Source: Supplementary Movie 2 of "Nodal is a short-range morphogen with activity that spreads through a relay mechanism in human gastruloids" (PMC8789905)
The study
The authors tag the cells' own Nodal protein with the fluorescent protein mCitrine, inserted between its pro-domain and mature domain, and follow where and when it is found in living cells, including cells grown as disc-shaped colonies on micropatterned glass.

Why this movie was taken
It is one of three matching movies of such colonies, each given a different signalling ligand (Activin, Wnt3A or BMP4). This is the Wnt3A-treated colony; the dose for this movie is not stated. Both Nodal copies carry the tag (NodalCit/Cit, ESI-017 line). Nuclei carry CFP-H2B (blue); yellow should be the mCitrine-tagged Nodal, though the legend does not name the colours. Single panel, one whole circular colony (pattern nominally 700 µm across), maximum intensity projection from a confocal microscope. One frame every 30 min for 43 h; the printed clock runs from 0 to 2580 min. Scale bar 100 µm.

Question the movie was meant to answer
Does the level of tagged Nodal change over time under Wnt3A, and if so when and where in the colony?

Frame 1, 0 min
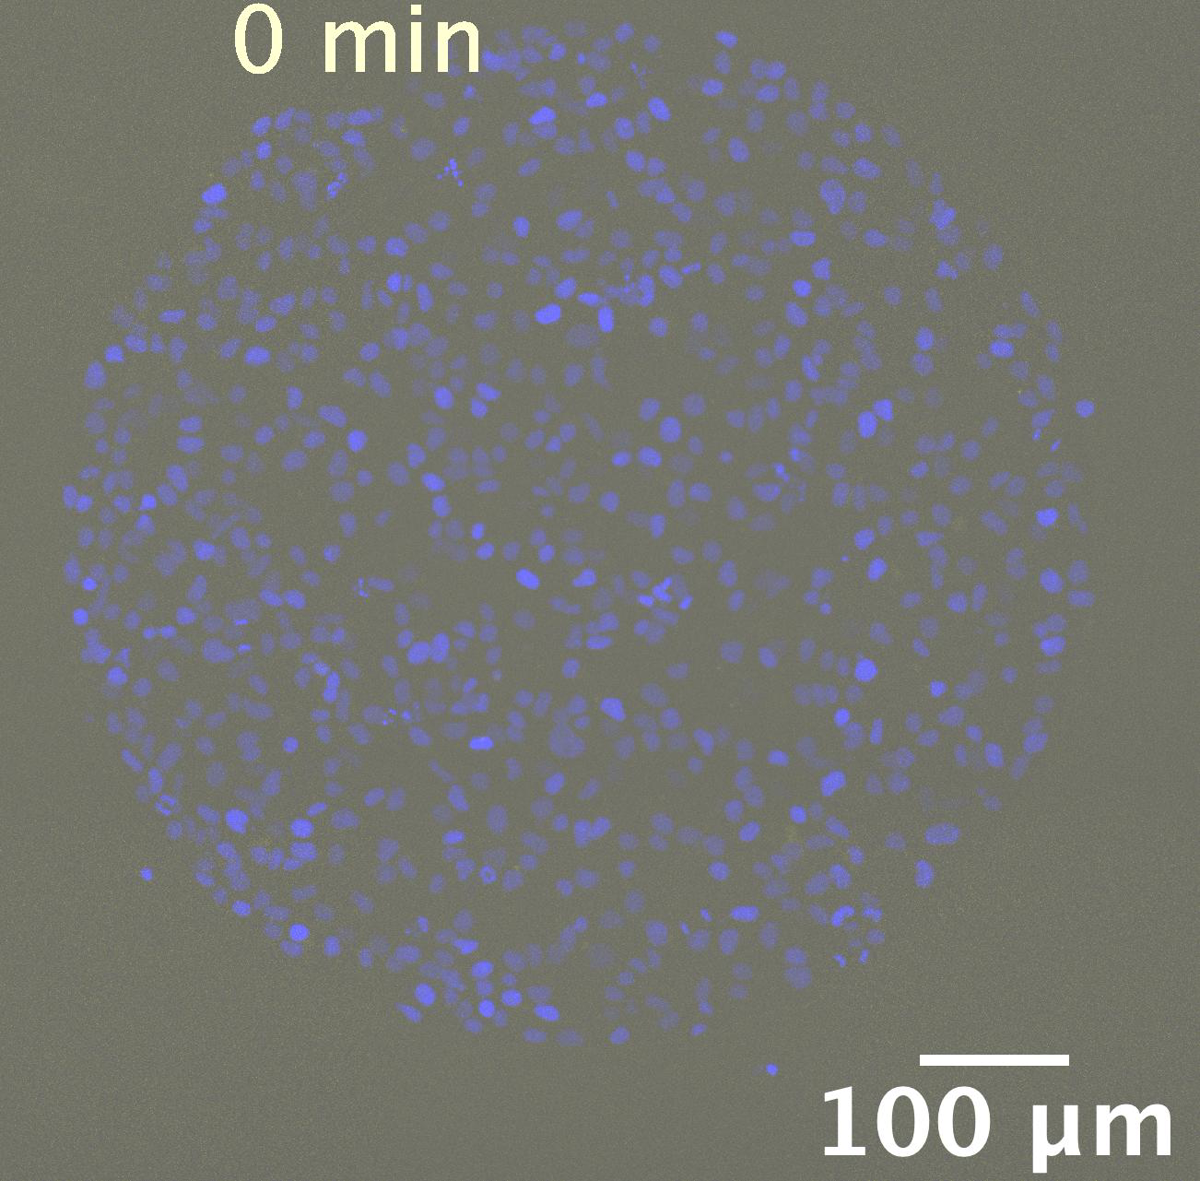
This colony is a disc of human embryonic stem cells, confined by its adhesive pattern, in which every cell can potentially both send and receive Nodal. Nodal is a TGF-β family ligand made as a precursor: a convertase cuts off the pro-domain, and the mature dimer binds activin-type receptors with a co-receptor, driving SMAD2/3 into the nucleus. In other work, SMAD2/3 activates NODAL itself as well as its inhibitor LEFTY, and Wnt, acting through β-catenin, can raise NODAL transcription and push cells toward primitive-streak-like fates, often first at the colony edge. Here Wnt3A is the input, and because the endogenous protein carries mCitrine, the readout is Nodal's abundance and location, not signalling activity.

At the start, the cells hold little detectable Nodal: mCitrine barely rises above the haze that also fills the cell-free surroundings, with no convincing ring or centre of production. Low basal Nodal could still lie below detection. The CFP-H2B nuclei are spread over the whole disc as an open layer with gaps, so the cells have room to proliferate. Their H2B brightness varies, probably through uneven transgene expression and chromatin compaction, and a few small fragmented clusters suggest some cells are dying.

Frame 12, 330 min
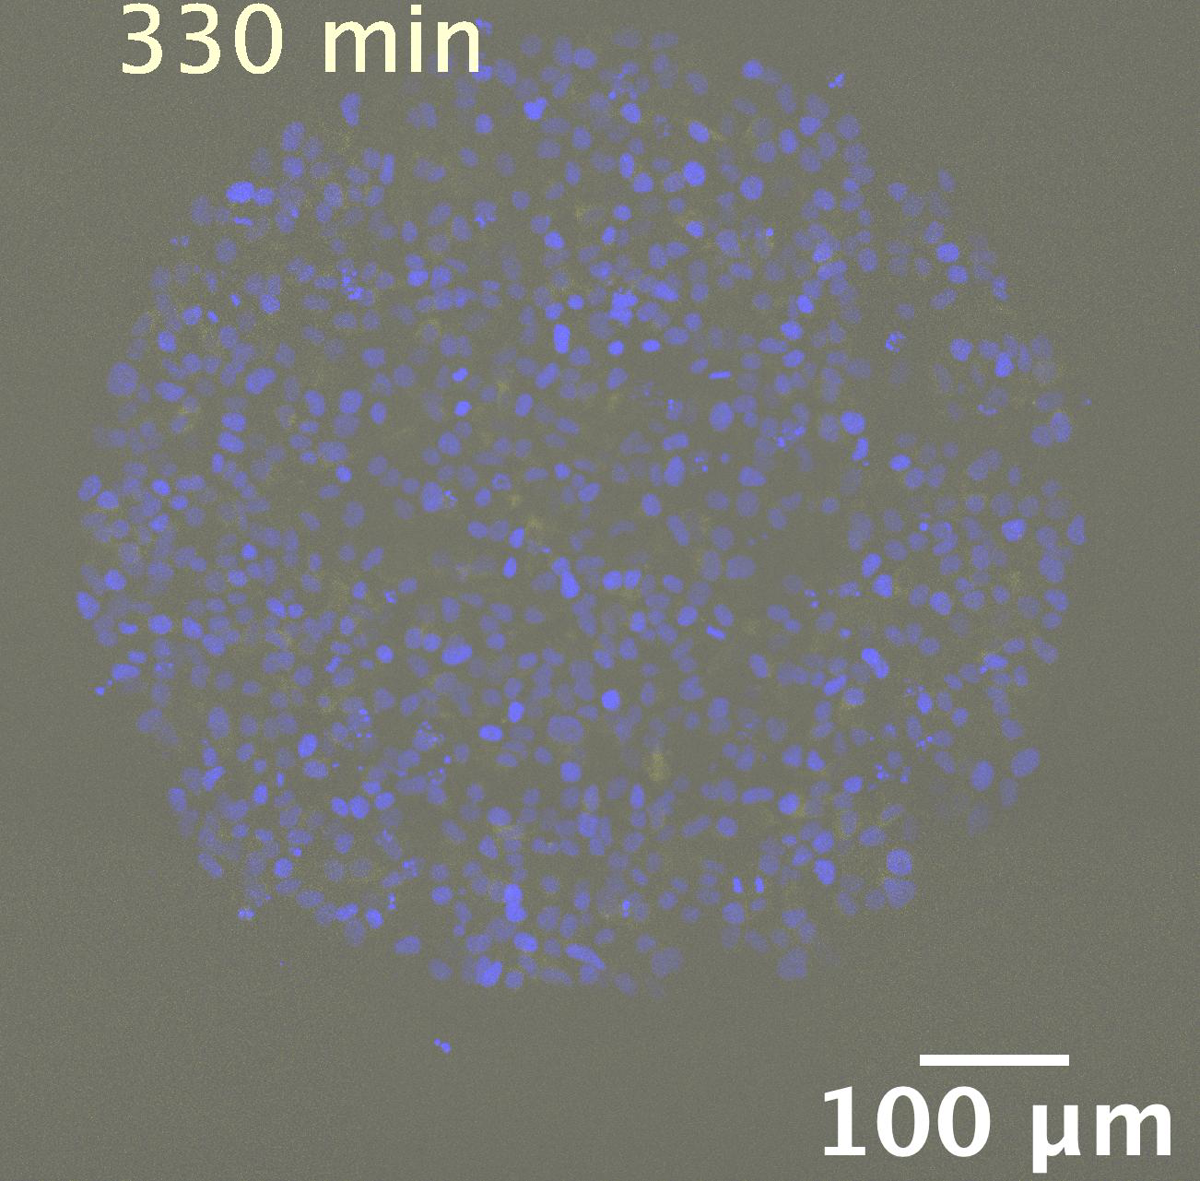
A scattered subset of cells has begun to accumulate detectable Nodal. From about 200 min, faint mCitrine patches appear, and by 330 min there are more of them across the disc, many well inside it, with no ring at the edge. The signal lies between and beside nuclei, fitting a secreted protein passing through the ER and Golgi, though this projection cannot separate that from Nodal held at cell surfaces. A lag of some hours is plausible if Wnt3A must first stabilise β-catenin, followed by transcription, translation and mCitrine maturation. The patchiness probably means cells differ in responsiveness or starting Nodal expression. Without an untreated colony, Wnt3A cannot be credited yet, and autofluorescence from dying cells could explain some patches.

Meanwhile the cells divide, with condensed plates and paired daughter chromatin appearing, and nuclei close many of the gaps. Some cells die: fragmented H2B clusters become more frequent, notably inside one margin, so growth outpaces loss.

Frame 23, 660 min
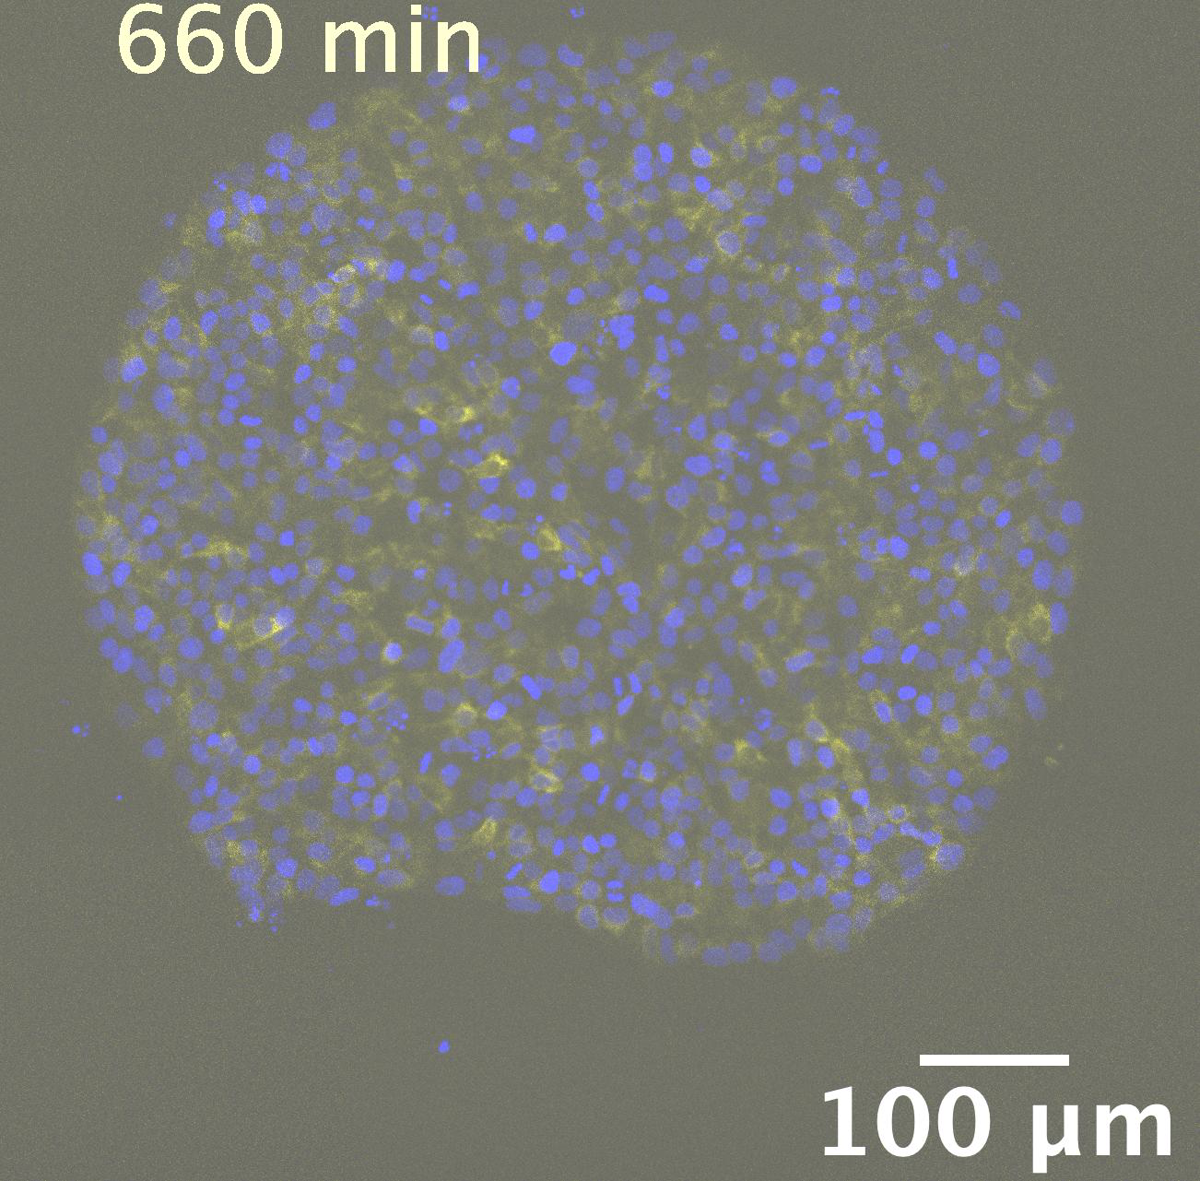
Nodal production has spread from a few cells to many across the disc, and individual producers keep accumulating it. Several can be followed for hours: a faint mCitrine patch brightens into a rim around an intact, non-fragmented nucleus. That persistence makes dying-cell autofluorescence an unlikely source for these cells, and the perinuclear signal fits Nodal in the ER and Golgi, with some perhaps at the surface. Recruitment is gradual, clearest after about 480 min; averaged over the colony, mCitrine above the haze is now four to five times its 330 min level. Bright cells sit among dim neighbours both at the margin and well inside, so there is no ring or travelling front, though part of the central region stays weaker. Wnt3A-driven transcription, later reinforced by Nodal's own SMAD2/3 feedback, could explain the steady rise, but neither is measured here.

One margin, already drawing in slightly by 330 min, withdrew most of its distance by about 420 min and reached roughly 70 µm or more inside its early position by 480 min, probably by local detachment or contraction. Part of it later bulged outward again. Cells still divide, and the layer is denser.

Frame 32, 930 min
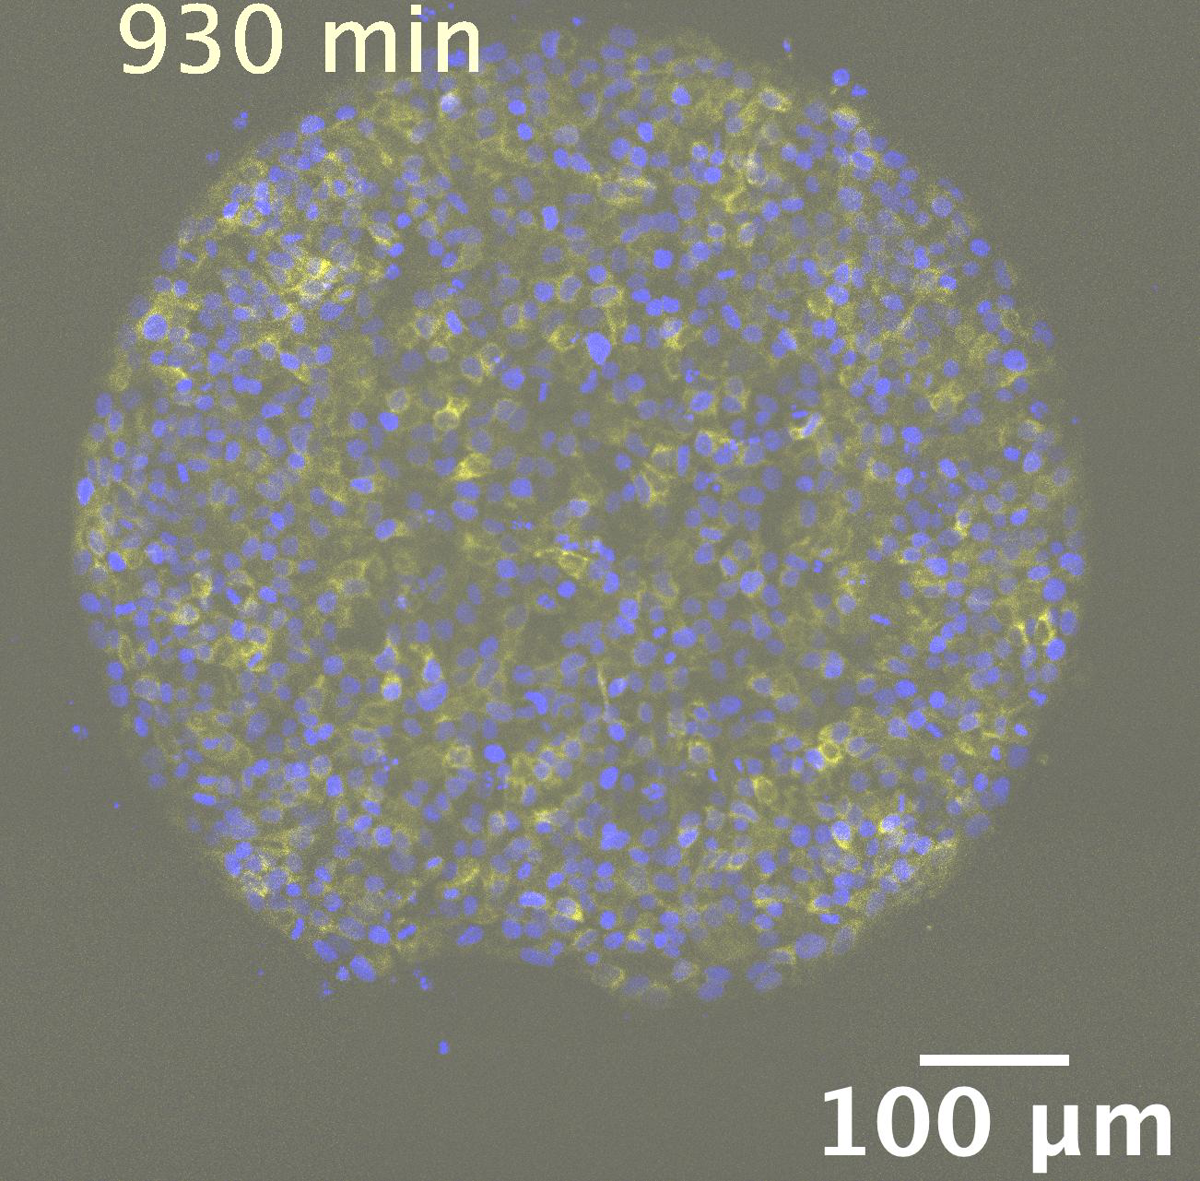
Nodal accumulation has become a colony-wide response, though cells still differ strongly. By 930 min many more nuclei carry a perinuclear mCitrine rim, and dim cytoplasmic signal now fills much of the layer between the bright producers. The rise is gradual from 720 min onward. Clusters already producing Nodal near the margin grow brighter, while new producers appear well away from them, which argues against simple relay from a few founder cells. A broad outer zone is now somewhat brighter than the centre, where strong producers remain scattered. That could mean stronger Wnt or Nodal responsiveness near the edge, but the outer cells are also more crowded, which would raise projected signal.

Producers keep proliferating: one Nodal-rich cell in the outer zone lines up its chromosomes in a metaphase plate at 750 min, separates them at 780 min, and leaves two neighbouring cells by 810 min that both keep an mCitrine rim. The daughters evidently share the mother's Nodal stores, and probably an active gene as well.

The retracted margin is recovering as cells spread or are pushed outward, narrowing the notch, while some fragments are shed along the edge.

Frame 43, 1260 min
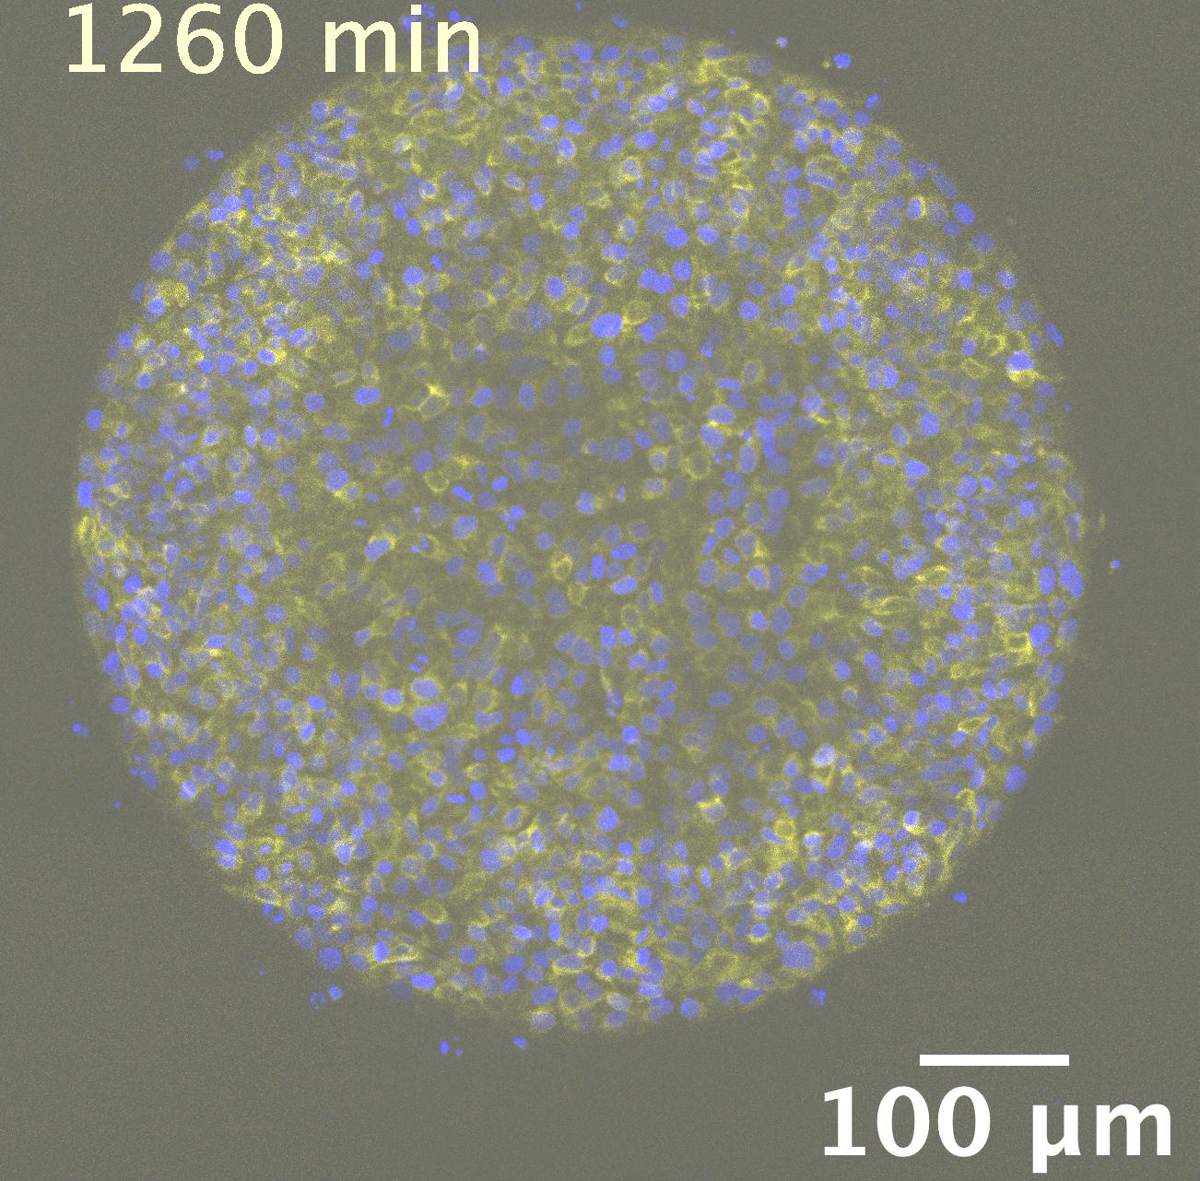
Nodal accumulation is becoming regional: cells in a broad outer zone now hold clearly more than those in the centre. Perinuclear mCitrine rims have multiplied there and the signal between them has risen gradually, while the centre keeps a dimmer background with isolated strong producers. This strengthens the radial bias suggested at 930 min, but the zone is uneven, reaches many cell diameters inward, and shows no sharp travelling front. Crowding still adds to the projected signal. However, many central cells have little or no rim around their nuclei, so fewer strong producers there probably contribute too. In other work on Wnt-treated micropatterned colonies, E-cadherin and the secreted inhibitor DKK1 help confine the Wnt response toward the edge; LEFTY could similarly restrain Nodal in the interior. None of these is measured here.

Cells closed the retracted margin by about 1140 min, restoring a nearly circular edge. Some of the refilled region's cells, including elongated ones at its border, are Nodal-rich, so retraction did not leave a lasting gap in production.

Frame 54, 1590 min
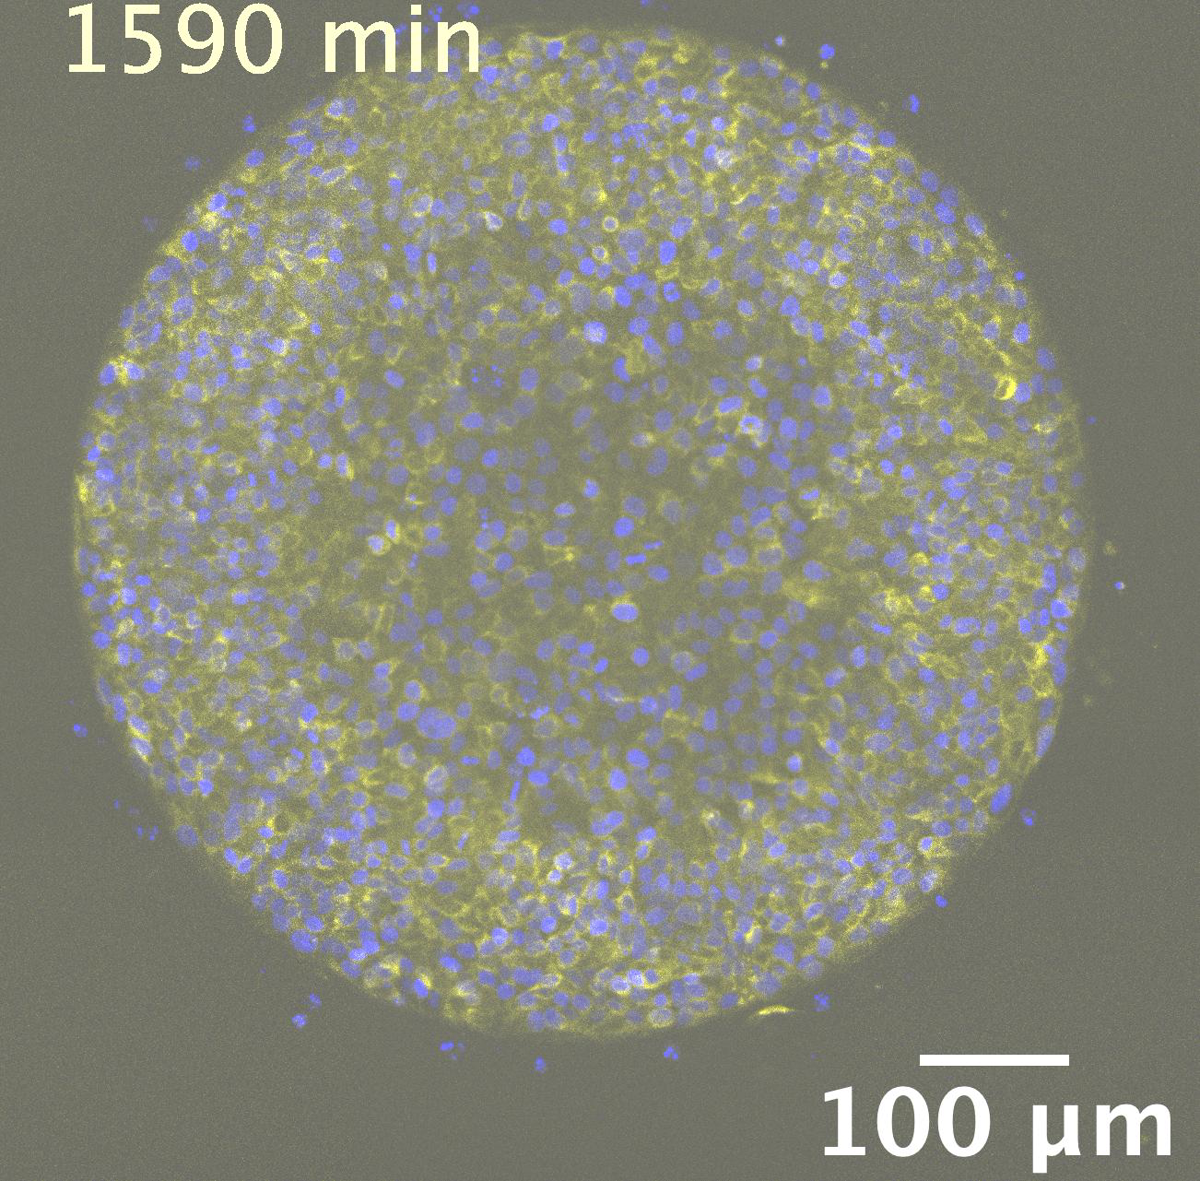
The colony is consolidating a broad outer zone of Nodal rather than extending it into the centre. Outside the dim core, mCitrine forms a more continuous network around nuclei, so the peripheral response looks more uniform as cells between the early strong producers fill in. The brightest cells rise little, suggesting that synthesis there may be nearing balance with secretion and turnover. Central cells keep dividing, with paired chromatin plates visible, yet few gain strong rims, and several earlier central producers have faded or can no longer be picked out. Dilution by division, Nodal release or reduced transcription could explain this, as could cells changing depth.

The zone's inner border remains ragged and has not clearly moved inward, which again argues against a travelling front. Peripheral nuclei are now smaller, paler and more tightly packed, probably because cells have grown taller or begun stacking. Crowding therefore still inflates the radial contrast, although the weak rims around central nuclei suggest it is not the whole cause.

